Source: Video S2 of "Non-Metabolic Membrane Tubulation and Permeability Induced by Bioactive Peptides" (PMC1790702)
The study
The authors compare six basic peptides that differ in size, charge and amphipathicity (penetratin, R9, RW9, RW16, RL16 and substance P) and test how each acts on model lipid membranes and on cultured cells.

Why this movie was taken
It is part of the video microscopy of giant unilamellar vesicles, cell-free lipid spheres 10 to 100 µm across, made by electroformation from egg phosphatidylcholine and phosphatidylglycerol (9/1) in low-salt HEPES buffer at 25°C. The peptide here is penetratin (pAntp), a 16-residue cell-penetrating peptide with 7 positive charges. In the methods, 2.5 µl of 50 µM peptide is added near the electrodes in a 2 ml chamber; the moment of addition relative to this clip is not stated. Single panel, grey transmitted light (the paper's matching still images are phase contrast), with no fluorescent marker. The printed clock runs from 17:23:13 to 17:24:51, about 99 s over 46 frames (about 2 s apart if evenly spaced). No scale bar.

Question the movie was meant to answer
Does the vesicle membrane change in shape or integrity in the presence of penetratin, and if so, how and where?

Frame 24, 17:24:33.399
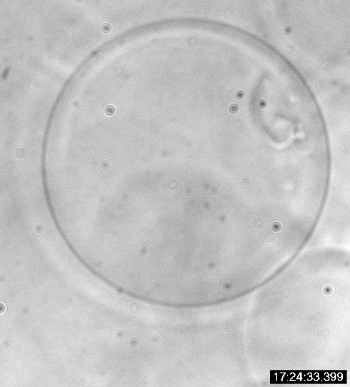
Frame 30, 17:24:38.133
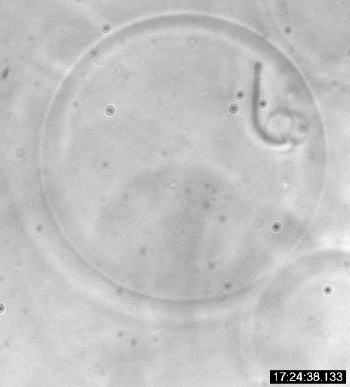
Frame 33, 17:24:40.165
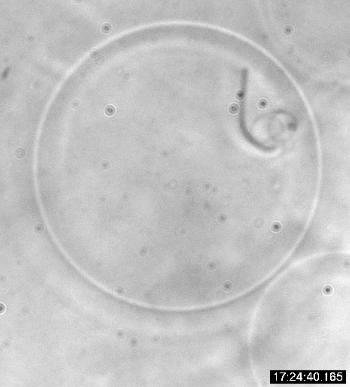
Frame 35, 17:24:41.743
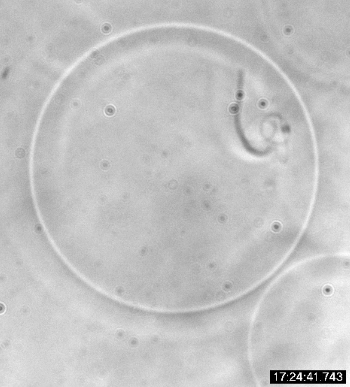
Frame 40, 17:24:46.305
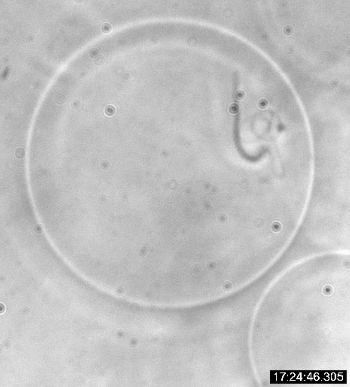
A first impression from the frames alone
The tube's straight arm lengthens cumulatively while the coil beside it dwindles, suggesting the tube unspools or grows. The notes judged growth step by step and never found it convincing, but the whole sequence shows a trend. Rough by-eye estimates of the projected span from tip to bottom of the bend are just over a fifth of the vesicle's diameter at 17:24:30, just over a quarter at 17:24:37 and nearly two fifths at 17:24:51. The two ends separate: the tip moves outward with the vesicle while the bend sinks toward the lumen. Most of the increase after frame 29 occurs while the arm is continuously visible, after the abrupt focus change. Over the same period the rounded loop beside the bend shrinks to an oval and is hardly recognisable at the end. This could be a coiled tube passing lipid around the bend into the straight arm, or real tube growth; the peptide's role is inference. Tilt toward the focal plane is the main competing explanation, and the pale tip in frame 46 shows that tilt does occur.

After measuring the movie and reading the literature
One peptide-treated membrane tube appears to lengthen
In this film a single hooked membrane tube inside a lipid vesicle exposed to penetratin looks longer over about half a minute, probably through real growth, which is what the authors made the film to show, and the coil beside it is not visibly used up.

There is no depth information and no peptide-free clip, so true tube length and the role of penetratin cannot be tested here. What follows concerns one tube in one vesicle.

The first reader proposed that the tube's straight arm lengthens while the coil beside it is used up. The arm does look longer. I removed fixed camera dirt, fitted the vesicle and traced the tube in 27 frames. Tip-to-bend span rises from 0.21 to 0.28, 0.35 and 0.39 of the vesicle diameter in frames 20, 29, 44 and 46. A threshold measure whose end points were not set by hand agrees in all 16 frames from 29 to 44. It fails in the last two frames, where the tip is pale, so the final value depends on hand tracing.

The rise is not steady. Of 17 steps after frame 29, ten rise, two fall and five are flat, and two single steps supply 19 of the 31 px gained. In the best-focused stretch, frames 29-34, the gain is near measurement error. The largest gain, from 35 to 97 px, comes before frame 29, when the tube is out of focus.

Could tilt explain it? In frames 29-30 the arm is about equally dark from tip to hook, as expected for a tube in one plane. Afterwards the tip loses contrast as the projection grows (rho -0.76), opposite to a fixed rod tilting out of focus. A fixed length would need about 42 degrees of tilt in frame 29. Real extension is therefore the better reading, at about 68%, but a faint tip coming into view at the abrupt steps remains a serious rival at about 25%.

The coil does not vanish. By eye it narrows, is distinct in frames 43-44 and still recognisable in frame 46, while a thin-walled bleb grows at the hook end. I could not trace the coil's contour, so unspooling is disfavoured rather than refuted. The tip stays 23-32 px below the rim while the bend moves inward. Drawing-out by vesicle movement has only a weak trend in its favour (p 0.08-0.10).

Two of three other vesicle movies opened show elongation: a stub in S3 goes from 38 to 45 px between frames 72 and 112, and RW16 tubes lengthen by eye in S4. Freshly electroformed charged vesicles can also grow inward tubes on deflation without peptide.

The paper's legend calls this movie 'Start of a growing tube induced by pAntp'. The observation is essentially the movie's stated content. Only the length trace, its unevenness, and the persistence of the coil are added.

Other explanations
1. Constant true length, with tilt or a faint tip coming into view (about 25%). For: two abrupt steps hold most of the late gain; tip fades in frames 35-40; automated length drops in frames 45-46. Against: uniform contrast in frames 29-30 and the negative span-contrast correlation. Depth of field was not calibrated, so the tilt limit is inferred.
2. Among real-extension mechanisms, unspooling of the coil (about 20% of those cases). For: loop narrows in frames 30-39; bend moves inward. Against: loop still visible in frames 43-46, looks linked to the hook by a thin strand only late, and a bleb grows at the hook end. Contour of the coil could not be traced, so a length budget was not possible.
3. Among real-extension mechanisms, passive drawing-out between a tip held near the moving rim and a lagging bend (about 25% of those cases). For: constant tip depth. Step gain against upward vesicle motion gives only a weak trend (rho 0.41, p 0.10, frames 29-46; 0.50, p 0.08, frames 33-46), so it is neither shown nor excluded.
4. Peptide-independent tubes of charged electroformed vesicles: known on deflation; not testable here; the paper reports no morphology change with substance P.
5. Splice or image drift: rejected; clock monotonic and dirt fixed to ±1 px in 46 of 46 frames.

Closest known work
PMC1790702 (source, opened) is the nearest: it presents this movie as a growing tube. Left as new: only a length trace and the note on the coil and bleb.
PMC2276244 (opened, passages): same group, penetratin makes tubes in PC and PC/PG vesicles, not in SM/cholesterol; no single-tube length trace in the passages read.
PMC6081385 (opened, passages): freshly electroformed DOPC/DOPG vesicles form inward nanotubes that lengthen on osmotic deflation without peptide; similar lipid charge and method, different trigger, tubes below 200 nm.
PMC8564416 (opened, passages): lumenal nanotubes as a lipid reservoir retracted by tension; opposite direction.
PMC5264427 (opened, passages): influenza C M1 makes inward tubules in charged vesicles; different agent.
PMC4956757 (not opened, abstract only): I-BAR tubes protruding into vesicles.

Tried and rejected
Integrated tube darkness as a conserved-material measure: follows focus (25,600 to about 40,800, then 26,500). Tube width as evidence of thinning: confounded by focus. Automated length in frames 45-46: fails on the pale tip. Skeleton pixel counts: noisy because of side branches. Coil segmentation: loop overlaps hook and bleb, so by eye only. Micrometre conversion: no scale bar. S3 as the same vesicle later: same camera dirt but different scale and vesicle size. S3 stub before frame 68: segmentation caught only the knob.

